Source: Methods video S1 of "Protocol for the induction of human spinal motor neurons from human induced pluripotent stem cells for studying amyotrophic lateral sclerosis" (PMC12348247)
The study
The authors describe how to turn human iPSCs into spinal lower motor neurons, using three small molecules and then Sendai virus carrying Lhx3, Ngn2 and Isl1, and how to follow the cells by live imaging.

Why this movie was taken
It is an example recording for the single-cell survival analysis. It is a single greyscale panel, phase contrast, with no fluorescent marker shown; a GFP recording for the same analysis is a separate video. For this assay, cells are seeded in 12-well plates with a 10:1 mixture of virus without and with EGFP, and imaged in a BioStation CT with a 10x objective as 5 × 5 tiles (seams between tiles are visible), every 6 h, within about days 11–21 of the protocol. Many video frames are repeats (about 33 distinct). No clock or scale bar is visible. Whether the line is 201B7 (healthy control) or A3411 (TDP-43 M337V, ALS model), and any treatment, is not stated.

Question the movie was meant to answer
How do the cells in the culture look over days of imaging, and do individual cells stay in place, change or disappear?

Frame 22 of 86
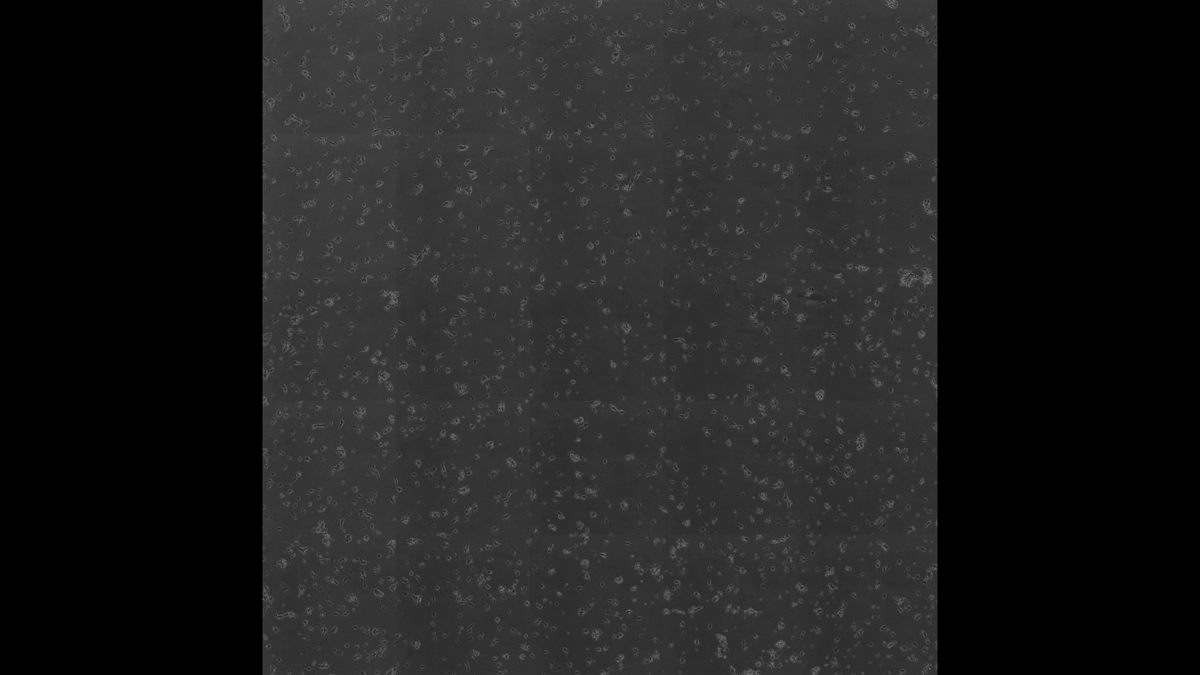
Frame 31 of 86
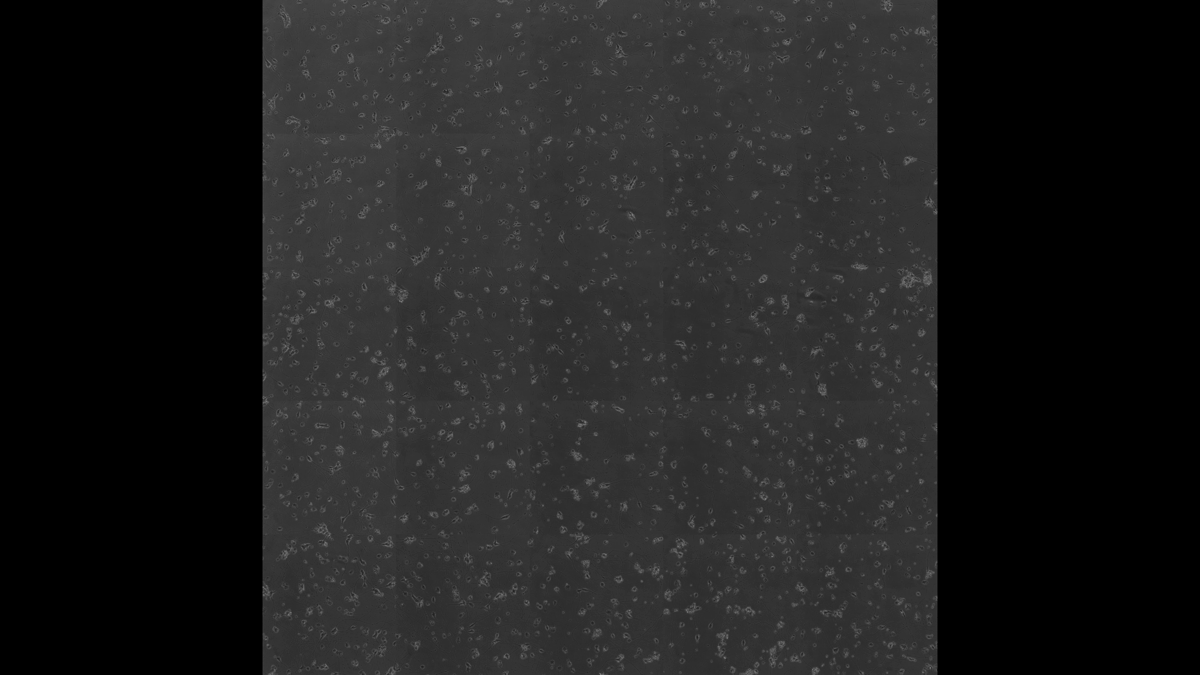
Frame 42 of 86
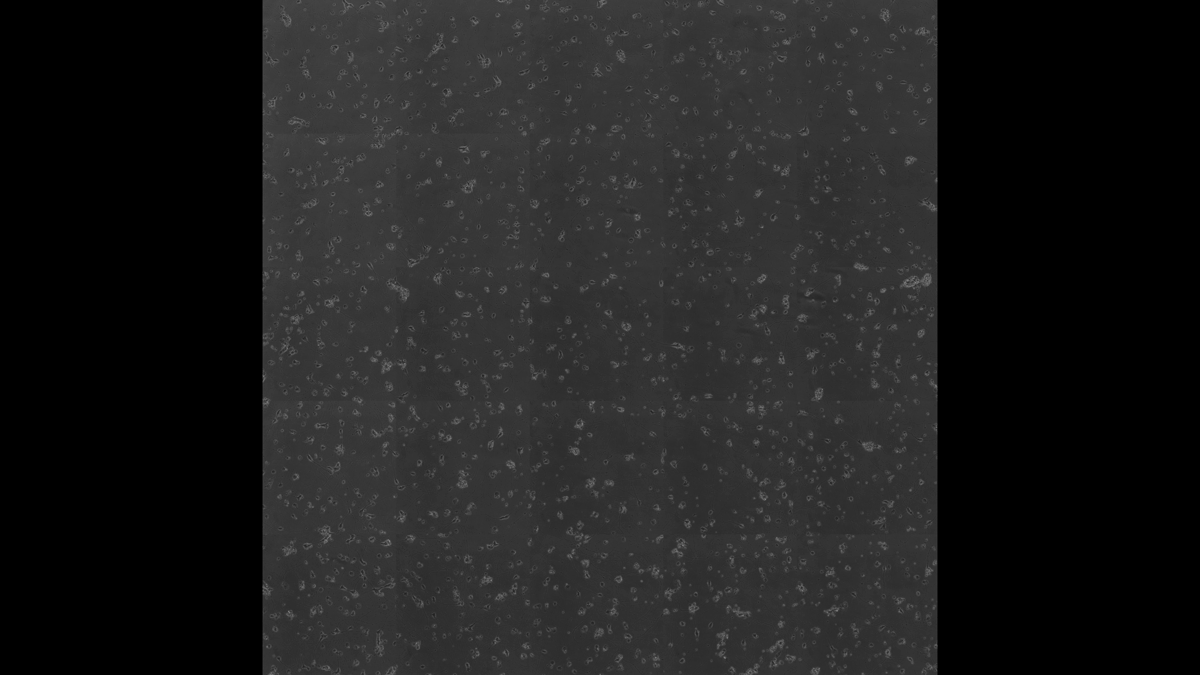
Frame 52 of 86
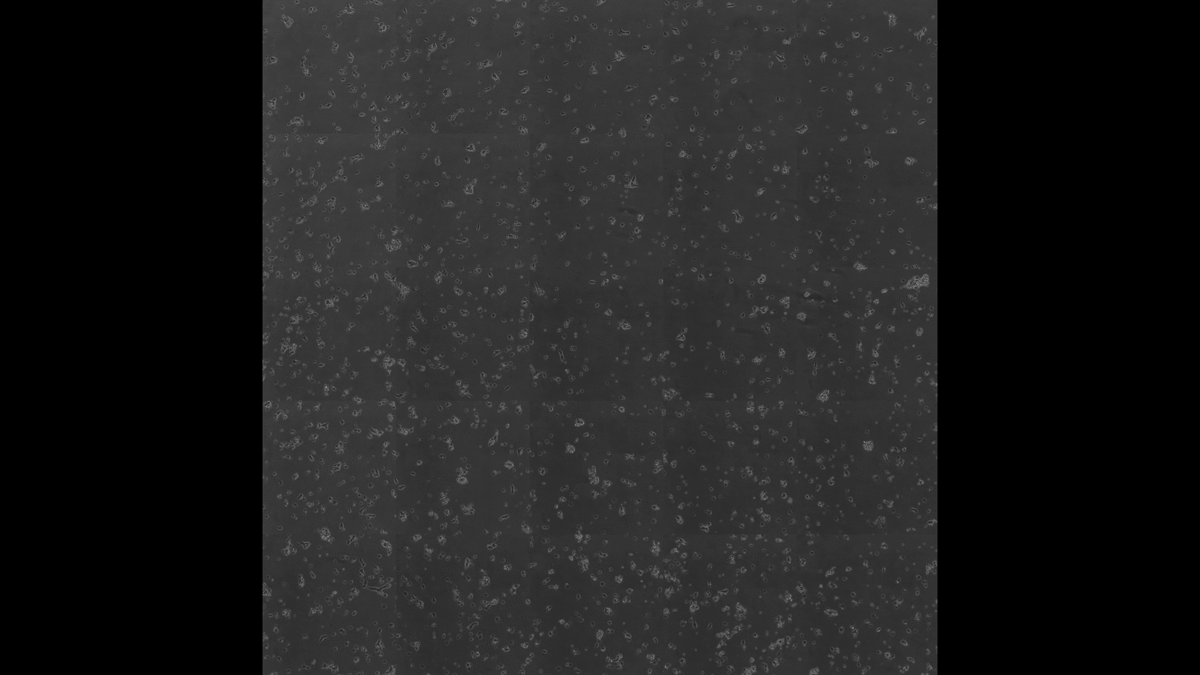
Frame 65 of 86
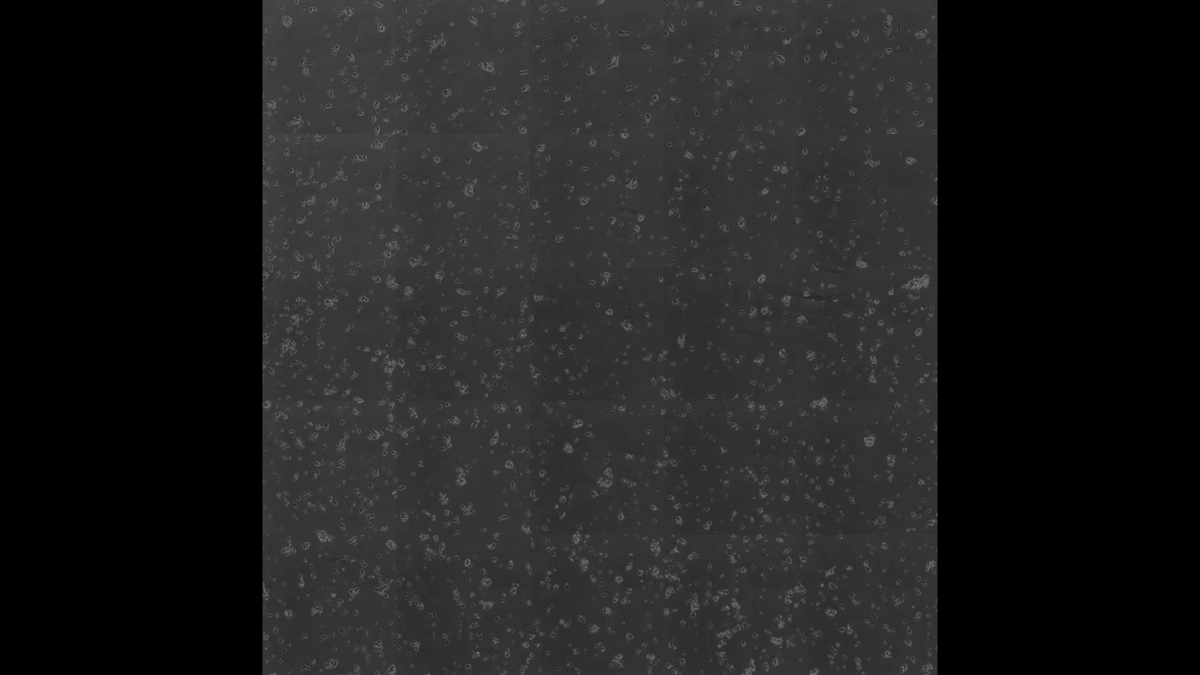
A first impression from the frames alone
Phase-contrast bodies outlast the EGFP label. Phase-contrast body density hardly falls after frame 22 in these frames. The notes record bright EGFP somata in the companion movie falling from about 410 to 170 over the whole recording, with about half of the typical abrupt losses leaving a body in place. In other work (cited in the notes) abrupt loss of a cytosolic reporter marks membrane rupture. I infer that many dead neurons stay attached as corpses, so a phase-based survival count would be too optimistic. Silencing of the viral reporter is a rival explanation.

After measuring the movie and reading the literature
Neurons lose their glow but bodies often stay
In one culture of human motor neurons, most cells that abruptly lost their green label left a body in place (72 of 84), except in one six-hour interval, probably a change of medium, when labelled and unlabelled bodies disappeared and others appeared elsewhere.

Limits first. These movies contain no death dye, no replicate well and no record of medium changes, so death and handling are inferred. S3 and S4 could not be used to follow bodies.

Human motor neurons were imaged in phase contrast (this movie) and EGFP (S2) at 20 matching time points, registered within a pixel. The reader's numbers hold: from 24 h to the end, phase bodies fall about 4% and bright EGFP somata about 60%. The counter notices a synthetic 30% loss as a 21-22% drop.

The sharper test is local: what is left where a soma loses EGFP? Of 233 bright track endings, 127 were abrupt by a strict rule. They differ by time.

Outside 66-72 h, 72 of 84 sites still hold a body 6 h later and 68 of 84 after 18 h. Cells that keep EGFP score 99% and 94%; nearby random sites score 46%. EGFP was steady beforehand and then fell to about 5% within one step, too fast for silencing or bleaching. Leakage from a ruptured, attached cell is the likeliest cause. Mobility is only weak support: after loss bodies move somewhat less (0.51 vs 0.76 px), some still move, and before loss there is no clear difference. Tracked survivors also brighten and then dim, from 65 to 92 to 65, so threshold counts mix in slow change.

The other 43 losses fall at 66-72 h. Here 27 of 43 sites are occupied against 49% by chance, so persistence is not shown. In that step 8.8% of unlabelled bodies vanish, 8.1% are new and 23 bright EGFP somata appear where none had been. Background EGFP is lower, though it had begun to slip one image earlier. The parent paper's schedule puts a medium change at 72 h. Displacement is likely, but lost and new cells cannot be paired, and only 8 of the 23 remain tracked to the end.

So the reader's observation stands and the corpse reading is probable for the 84 losses. The flat total is weaker evidence, because labelled cells are a minority and selective loss is not excluded.

The protocol does not report this. The parent paper already reports debris mistaken for cells, and loss of fluorescence is a known mark of membrane rupture. New here are the event counts and the clustered loss. Figure 4F steps near 60 h in controls and 66 h in M337V; whether handling causes those steps is an open question that censoring the interval would answer.

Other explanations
Reporter silencing: unlikely (about 5%) for the abrupt losses, because a stable protein should fade over days (established knowledge) and the drop is about 20-fold in 6 h with no earlier decline. It may explain slow fades, which I did not classify.
Photobleaching: unlikely (about 3%) for abrupt losses. But the 125 somata followed throughout are not constant: median 65 at start, 92 at the peak, 65 at the end, with a drop from 91 to 77 at 66-72 h. Slow dimming therefore contributes to threshold counts.
Focus or drift: about 3%; drift under 1 px, sharpness steady.
Neighbour or clump filling the site: real, 46-49% by chance. It inflates raw persistence and is corrected for, but cannot produce 72 of 84.
Selective loss of EGFP cells while unlabelled cells live: not excluded as the reason the total phase count is flat (about 30%); labelled cells are a minority. It does not change the local result.
Death coinciding with the medium change rather than displacement: not excluded for part of the 43; only 23 new bright somata appear and 15 of those lose GFP or tracking before the end.

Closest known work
Nearest: PMC11784480 (Setsu et al. 2024, parent paper; relevant passages opened). Same cells and assay. It says debris increased, was hard to distinguish from live bodies and was counted as cells, hence single-cell EGFP tracking; it also says half-volume changes are used to avoid damaging cells. Its Figure 5 was not viewed.
PMC8421388 (GEDI; passages opened): loss of fluorescence indicates membrane rupture and marks neuronal death, and fluorescent debris may persist for days, in rat neurons among others.
PMC9449453 (abstract-level passage): disappearance of labelled neurons as a sign of toxicity. PMC5363292 (passages): some EGFP cells disappear over time. PMC12779551: keyword lookup gave no match, so unchecked.
What is left as new: the per-event count (72 of 84 losses leave a non-fluorescent phase body) and the concentration of 43 of 127 abrupt losses in one interval with turnover of unlabelled bodies.

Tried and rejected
Fixed occupancy threshold: 81% against 71% by chance over all 127 losses, a weak difference; replaced by each site's before/after ratio. Patch correlation alone: 46% of unrelated bodies exceed 0.6, so supporting only. Mobility before loss: no clear difference, so no claim that cells stop moving first. Sweep direction at 66-72 h: at most 3 coherent votes; lost-to-new distances no shorter than random (51 vs 49 px, p = 0.56). Fate of the 23 new somata: 8 stay tracked to the end, 15 do not. Turnover at 12-18 h (6.2% of GFP-negative bodies gone, 16 losses, 7 new GFP somata): unexplained, a lead. One search for medium change as a false death signal found nothing relevant, a limited negative.

